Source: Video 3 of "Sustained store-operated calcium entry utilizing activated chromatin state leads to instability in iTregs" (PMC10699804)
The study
The authors compare mouse conventional CD4 T cells (Tconvs), thymus-derived regulatory T cells (tTregs) and regulatory T cells induced in vitro with TGF-β and IL-2 (iTregs), asking how T cell receptor signalling and chromatin accessibility relate to how stably they keep their identity.

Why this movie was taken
It is one of three matching movies (Video 1 Tconvs, Video 2 tTregs, Video 3 iTregs) of calcium well after stimulation. This one shows iTregs, sorted by a Foxp3 fluorescent reporter (RFP in the methods), rested 1 day, loaded with the calcium dye Fluo-4 AM (green, brighter when cytosolic calcium rises) and activated with anti-CD3 and anti-CD28 in a confocal dish. Single panel. The caption says recording began 50 min after activation and lasted 600 s at 10 s intervals; the methods give 20 min at 6 s, and the file has about 83 distinct frames, so exact timing is unsure. No clock or scale bar.

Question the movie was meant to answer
What does calcium do over time in individual iTregs about an hour after activation?

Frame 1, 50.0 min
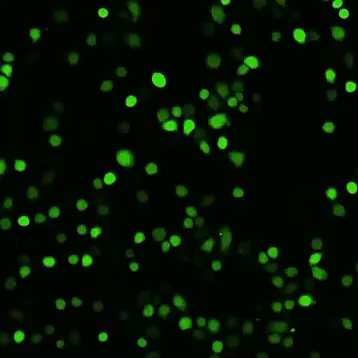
These are iTregs, CD4 T cells that TGF-β and IL-2 pushed to express Foxp3, and anti-CD3 and anti-CD28 have been engaging their T cell receptor and CD28 for close to an hour. In T cells generally, receptor signalling activates PLC-γ1, whose product IP3 empties calcium from the ER; STIM1 senses the loss and opens Orai1 channels in the plasma membrane. Cytosolic calcium then reflects this influx balanced against pumping by SERCA and PMCA, and while it stays high calcineurin keeps NFAT in the nucleus. The movie asks whether that late phase is sustained, oscillating or shut down in individual iTregs, for comparison with Tconvs and tTregs.

At this moment the population is heterogeneous: some cells have intense Fluo-4 signal, many are intermediate, and others are barely detectable, even side by side in the same cluster. This fits some iTregs still holding calcium high while others are near rest, but Fluo-4 is a single-wavelength dye, so uneven loading, cell thickness or focus could give the same spread. Only change within a cell over time will separate these. Most cells are rounded and a few are elongated or pointed, probably spreading or crawling, so many seem to be settled rather than migrating.

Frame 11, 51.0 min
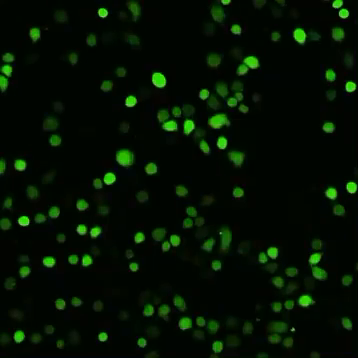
Most iTregs hold calcium nearly constant over this minute, but a few already move it. The left-hand member of a close pair in the left-centre group brightens by about half between 50.6 and 51.0 min while its partner stays level and neither cell moves; this is probably a burst of IP3-driven ER release, Orai1 opening, or both. A small round cell in the upper central cluster does the opposite, losing about a quarter of its Fluo-4 signal in roughly 15 s near 50.4 min, as if SERCA and PMCA suddenly exceed influx. Neighbours of both stay steady, so a field-wide focus shift or bleaching cannot explain either.

For the steady majority the spread in brightness is still unexplained: closely matched influx and pumping would look flat, and so would resting cells with different dye loads. The very brightest cells sit near the top of the display range, so a further rise in them could go unseen. Calcium oscillations in antigen-stimulated T cells have been put at 2-4 mHz, about 4-8 min per cycle (PMC9011325), so one quiet minute does not exclude them.

The cells also stay in place. A few irregular ones slightly reshape their edges without travelling, which suggests local membrane activity more than the crawling I raised earlier.

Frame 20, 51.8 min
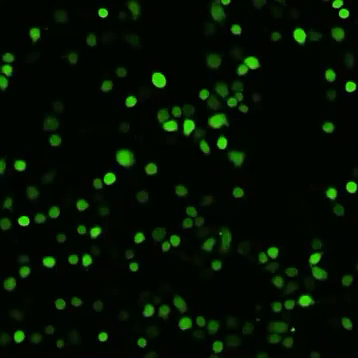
Individual iTregs can still switch calcium on and off nearly an hour into stimulation, each on its own schedule. Near the lower left edge, a cell that had stayed dim more than doubles its Fluo-4 signal between consecutive frames, within about 8 s on the nominal timing, without moving. It was therefore loaded with dye and sitting at low calcium, so dim does not always mean poorly loaded. A rise this fast probably reflects IP3-driven ER release, Orai1 opening, or both; the dye cannot separate them.

The pair member that brightened in the last minute completes a pulse: it fades over roughly 25-30 s and settles a little below where it began, while its partner stays bright. The whole pulse lasts under a minute, which fits brief influx or release followed by SERCA and PMCA clearance. A round cell in the upper left makes a smaller pulse of the same kind, up by about a third near 51.4 min and already falling by 51.8 min. Steady neighbours argue against a field-wide focus shift or bleaching.

Most iTregs remain steady, so transitions are sparse. The short pulses and the sharp step show that more than one calcium pattern coexists, but no cell has yet repeated its rise.

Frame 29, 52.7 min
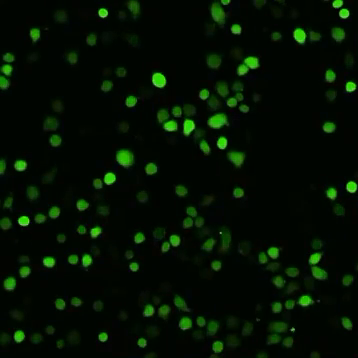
The iTregs are mostly quiet for another minute, with one clear new fall. A bright round cell beside the upper central cluster loses about a fifth of its Fluo-4 signal within roughly 20 s near 52.1 min and then holds the new level, without shrinking or moving. Influx has probably weakened, so SERCA and PMCA bring calcium to a lower balance. The lower-left cell that switched on last interval keeps climbing until about 52.5 min and then stays bright, so its rise has a fast first step and a slower second phase; probably Orai1 influx continues after any ER release. The pair member that finished its pulse stays low beside its brighter partner. Less than a minute of follow-up cannot exclude slow oscillation.

Shape changes without an obvious matching calcium rise. An elongated cell in the lower centre draws out a tapered end while its body stays put, and one near the upper edge lengthens slightly. This is probably actin-driven spreading or early polarisation, with most neighbours still rounded and stationary.

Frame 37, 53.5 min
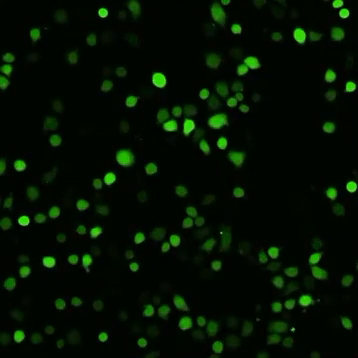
The lower-left iTreg that switched on near 51.8 min is now lowering its calcium. Its Fluo-4 signal holds a plateau through the first half of the interval, then falls by about a third over the last 20 s or so, without the cell moving. It ends intermediate rather than dark, so this is a plateau of about a minute that is now decaying. Orai1 influx has probably weakened enough for PMCA and SERCA to outpace it, though a small focus change in this cell alone could contribute. A round cell in the upper left also eases down over the interval, more slowly. Nearly all other iTregs hold their level, so the changes remain sparse and unsynchronised, and one cell falling does not establish a repeating cycle.

Shape again changes independently of calcium. A bright cell in the lower-left group draws out a thin, faint tail while its body stays put and bright, perhaps a uropod-like extension or an adhesive tether. The elongated lower-centre cell pulls its tapered end partly back in, so that extension was transient.

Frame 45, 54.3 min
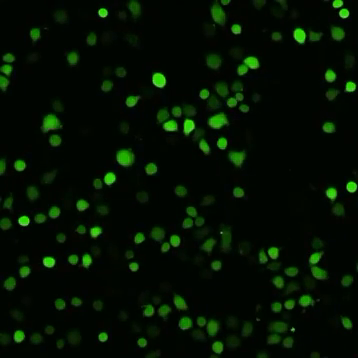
Another iTreg switches calcium on, again on its own schedule. On the left side of the field, a large, dim cell begins to brighten near 54.2 min and reaches more than three times its earlier signal one frame later, so most of the rise takes about 10-15 s. The round cell just below it holds steady, which argues against a focus shift. As before, ER release and Orai1 opening could each contribute. This cell had already pushed a faint foot out from its flat base by about 53.8 min, while its calcium was still low, so here protrusion comes before the calcium rise. Its footprint then broadens, measured against its own brightness, so it is probably spreading further as calcium rises.

A bright cell in the lower-right group does the opposite, losing about a quarter of its signal between 53.9 and 54.3 min, as if efflux and SERCA uptake now exceed influx. Most others remain steady, so iTregs keep the capacity for calcium signals, but few use it in any given minute.

The faint tail in the lower-left group has largely withdrawn. The cell beside the upper central cluster, which lowered its calcium two minutes ago, grows a short point without an obvious new calcium change.

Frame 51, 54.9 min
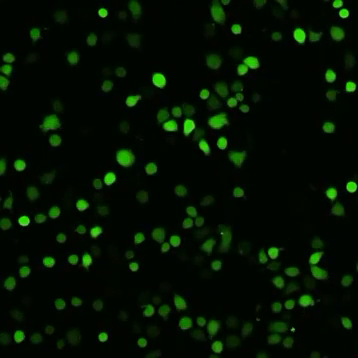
Several iTregs change calcium within this half minute, in both directions. The left-side cell that switched on last interval is already easing: its Fluo-4 signal drops by nearly a fifth but stays far above its earlier dim level, while the round cell below changes little. ER release has probably faded, leaving weaker Orai1 influx against PMCA and SERCA. A small foot at its base extends further sideways as the signal falls, so the cell is probably spreading or probing with actin-driven protrusions.

A bright cell in the lower-left group also lowers its calcium, falling from about 54.4 min and still declining at the end, without moving. Against this, three cells rise between about 54.5 and 54.9 min. The elongated member of the upper central cluster brightens by roughly a third. The pointed cell beside that cluster brightens by about a quarter. The lower-right cell that had just dimmed regains much of its loss. Influx is probably being renewed in each, independently of its neighbours. A very dim cell near the top becomes modestly brighter and fuller in outline, which could be a small calcium rise or a larger part of the cell entering focus.

Most other iTregs keep their levels. A fall followed by recovery in the lower-right cell shows that a decline need not be a shutdown.

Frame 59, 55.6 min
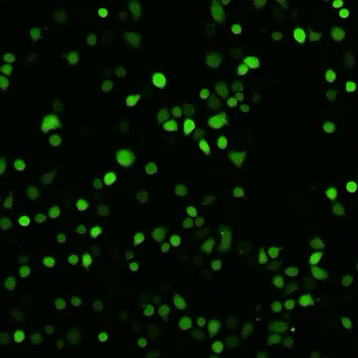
The left-side iTreg raises its calcium again before returning to its earlier dim level. Its Fluo-4 signal leaves the lowered plateau near 55.0 min and climbs by about a third over the next 30-40 s, while the round cell below barely changes. Its calcium therefore fluctuates on a raised baseline, perhaps through renewed ER release or stronger Orai1 influx. Two rises about a minute apart hint at oscillation but do not establish a period.

The same cell reorganises its edge: its ragged small protrusions give way to a smoother outline with one broad basal lobe, probably through actin remodelling and retraction. Its footprint does not shrink during the climb, so compaction of the body is unlikely to explain the brightening.

A new rise appears in the three-cell group near the centre. Its uppermost member steps up by about half between 55.3 and 55.6 min while its two neighbours stay level. A cell in the left-centre of the field also begins to brighten. The dim cell near the top keeps brightening and now tapers to a point, consistent with spreading, a calcium rise, or both. Most other iTregs hold their levels, so this dynamic behaviour remains confined to a minority.

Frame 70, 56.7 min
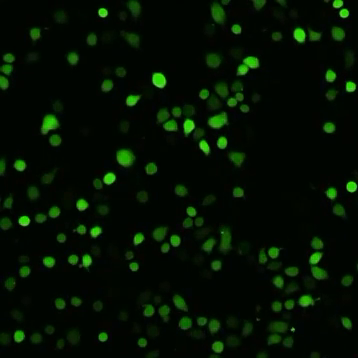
The left-side iTreg now keeps its calcium high instead of cycling. After its second rise, Fluo-4 stays bright for the whole minute while the round cell below is steady, so Orai1 influx is probably balancing PMCA and SERCA again. This weakens the hint of a roughly one-minute oscillation; an irregular fluctuation on a raised plateau fits better. Its far side draws in and the basal lobe narrows into a distinct foot while calcium changes little, so edge remodelling does not need a new calcium swing.

The pair member in the left-centre group that made a short pulse near 51 min now rises a second time, by about half between 55.7 and 56.1 min, and stays up, with a fine protrusion at its side. The same iTreg can thus signal repeatedly, here about five minutes apart. Two events do not define a period. The central three-cell member that stepped up last interval holds its plateau. A narrow cell at the near edge of the lower-right group ends about a third dimmer and thinner, through falling calcium, retraction out of focus, or both. A round cell in the upper left begins to brighten sharply just before 56.7 min.

Two cells in the upper left lose small points and become smoother, probably by local actin retraction. Most iTregs hold both calcium and position.

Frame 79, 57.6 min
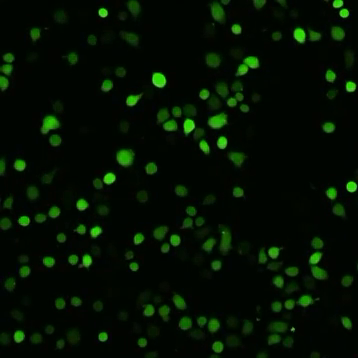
The iTregs change calcium in both directions this minute. In the upper left, the round cell that began to brighten completes its rise by about 56.8 min, reaching twice its earlier signal in under 20 s and then easing only slightly; this is the same cell that made a small pulse near 51.4 min. In the three-cell group near the centre, the brightest member drifts down and then drops most steeply near 57.3 min, ending close to or below its level before 55.5 min while its two neighbours stay steady. Its episode was therefore a plateau of nearly two minutes that has shut off, probably as Orai1 influx fails and PMCA and SERCA clear the calcium.

A very bright round cell toward the left edge, flat since the start, begins to dim from about 57.1 min without changing size, so even the brightest cells can lower calcium. Two round cells in the upper left also end dimmer, but their outlines look smaller too, so rounding up or a focus change could contribute. The left-side iTreg stays bright for a second minute, which further supports a raised plateau over regular oscillation; its basal foot persists and is now set off by a sharper notch.

The cell beside the upper central cluster draws its short taper into a longer, thin tail by about 57.2 min and keeps it, with its body in place and its calcium unchanged. This is probably actin-based polarisation or an adhesive tether.

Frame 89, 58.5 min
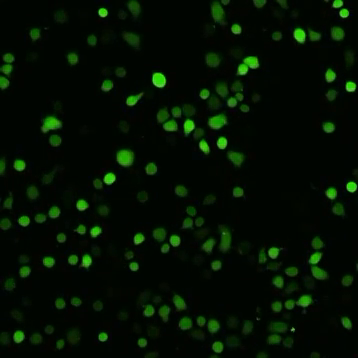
The iTregs make few calcium changes in this minute, and these mostly extend earlier ones. The very bright round cell toward the left edge keeps dimming until about 58.3 min, ending roughly a third below its long plateau, probably as Orai1 influx declines against PMCA and SERCA. The two upper-left cells that dimmed and looked smaller last interval brighten again and recover much of their outline, so shape or focus probably explained part of that dip. The central three-cell member stays low, with no rebound. The left-side cell keeps Fluo-4 high for a third minute beside its steady round neighbour. I see no sudden new switch as large as the earlier ones.

Shape is also active. The left-side cell shortens its basal foot, flattens, and pushes a broader lobe out on the opposite side, so it is redistributing protrusions at sustained high calcium, probably through actin remodelling. A cell below the centre loses its pointed corner and rounds up early in the interval, and a bright lower-right cell largely withdraws its thin side process. The cell beside the upper central cluster keeps its tail, so that polarity outlasts most other protrusions seen here.

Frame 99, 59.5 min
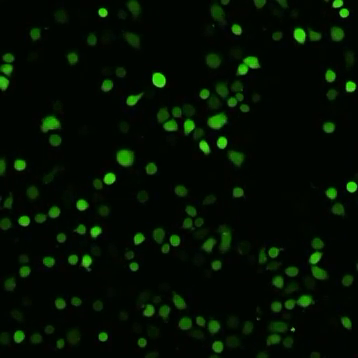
Most iTregs hold calcium over this minute, but one switches on. At the upper-left edge, a cell in the small edge group brightens by about 40% between 59.0 and 59.5 min, without moving and while the cell beside it changes little; ER release, Orai1 opening, or both could drive it. The round cell toward the left edge that had dimmed regains part of its signal, so its fall was not a lasting shutdown. The left-side cell stays far above its original dim state for a fourth minute, although its body ends slightly dimmer while the round cell below is nearly steady. That could be a small easing of Orai1 influx relative to PMCA and SERCA pumping, or just a change in cell thickness. An elongated cell near the upper edge fades by about a third, which could be falling calcium or movement out of focus.

The left-side cell gradually draws in the broad lobe it pushed out last interval and settles into a dome with a flat underside, keeping its short basal foot. The lobe was therefore transient, probably an actin-driven protrusion that failed to anchor. A faint elongated cell below it becomes thinner and longer without brightening, and the tailed cell beside the upper central cluster keeps its tail. Small shape changes thus continue at both high and low Fluo-4 signal.

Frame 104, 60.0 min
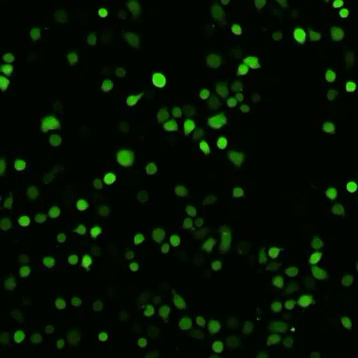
The iTregs stay mostly quiet over this half minute. The cell at the upper-left edge that has just switched on holds its raised signal. A round cell at the upper edge of the lower-right group steps up by about a fifth near 59.7 min, returning to the level it held a minute earlier, so this is recovery from a dip; renewed Orai1 influx or a small thickness or focus change could do it. The left-side cell remains high nearly five minutes after its second rise, so influx still seems to balance PMCA and SERCA.

The elongated lower-centre cell extends a thin point again without brightening, but from the end opposite to its earlier taper. Its probably actin-driven probing therefore changes direction without a matching calcium swing.

Across these ten nominal minutes, individual iTregs make sparse, unsynchronised steps, short pulses and plateaus. A few rise twice, from one to five minutes apart, and I have followed no regular oscillation. A cycle of several minutes would be too slow to establish here. Whether the many steady cells sit at raised or resting calcium remains unresolved without calibration.

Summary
In these iTregs, receptor stimulation probably drives ER calcium release and Orai1 influx, opposed by SERCA and PMCA; Fluo-4 reports only the net cytosolic result. Nearly an hour after activation, about a quarter of 117 measured cells made at least one step of 25% or more in ten nominal minutes, each on its own schedule; the rest changed less. A lower-left cell jumped within about 8 s near 51.8 min, climbed to 52.5 min, began falling near 53.4 min and was nearly back to its starting level by the end. A left-side cell rose near 54.2 min, eased, rose again from 55.0 min and stayed high to 60.0 min. A central cell stepped up near 55.5 min and shut off near 57.3 min. Two other cells made short pulses near 51 min and rose again about five minutes later, and a left-edge cell switched on near 59.3 min. Most cells stayed in place, though several extended and withdrew protrusions, often without a matching calcium change.

Signal in the typical cell drifts down by about 14%, and the round cell below the left-side cell by about a quarter. Bleaching, dye loss or slowly falling calcium could each explain this.

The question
Individual iTregs are mostly flat, but a minority keep making unsynchronised steps, pulses and plateaus, so the late calcium response is not shut down. I followed no regular oscillation. Oscillations reported for T cells run at 2-4 mHz, about 4-8 min per cycle (PMC9011325), so two rises five minutes apart fit such a rhythm without proving it.

The matching movies sharpen the answer. By the same measure, 32 of 117 iTregs (27%), 52 of 106 Tconvs (49%) and 3 of 112 tTregs (3%) made a step. The iTregs thus resemble active Tconvs more than the almost static tTregs. This rests on one field per cell type and compressed files whose display settings may differ. Fluo-4 is uncalibrated, so the steady cells could sit at raised or resting calcium. An unstimulated iTreg control would also be needed, since 20% of untreated Jurkat cells showed spontaneous irregular calcium excursions over about 3 h (PMC9011325).

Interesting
1. Calcium can rise in seconds yet last from under a minute to more than five minutes in different cells. This could mean prolonged Orai1 influx, slow clearance, or repeated receptor engagement. I am confident of the time courses, not the mechanism. Test with ratiometric dye, Orai1 block and calcium removal during a plateau.

2. The left-side cell had a flat base from the start and put out a faint foot by about 53.8 min, some 20 s or more before its calcium rose; its footprint then widened. Contact may trigger calcium, or calcium may promote further spreading. With one cell, confidence is low. Test with a membrane marker, interference reflection imaging, BAPTA and actin inhibitors.

3. The cell beside the upper central cluster lowered its calcium near 52.1 min, grew a point by about 54 min, raised calcium again near 54.8 min, and kept a lengthening tail to 60.0 min without migrating. It could be a uropod or an adhesive tether. The tail is clear, its identity a guess. Stain for CD44 and phosphorylated ERM proteins, and test integrin blockade.

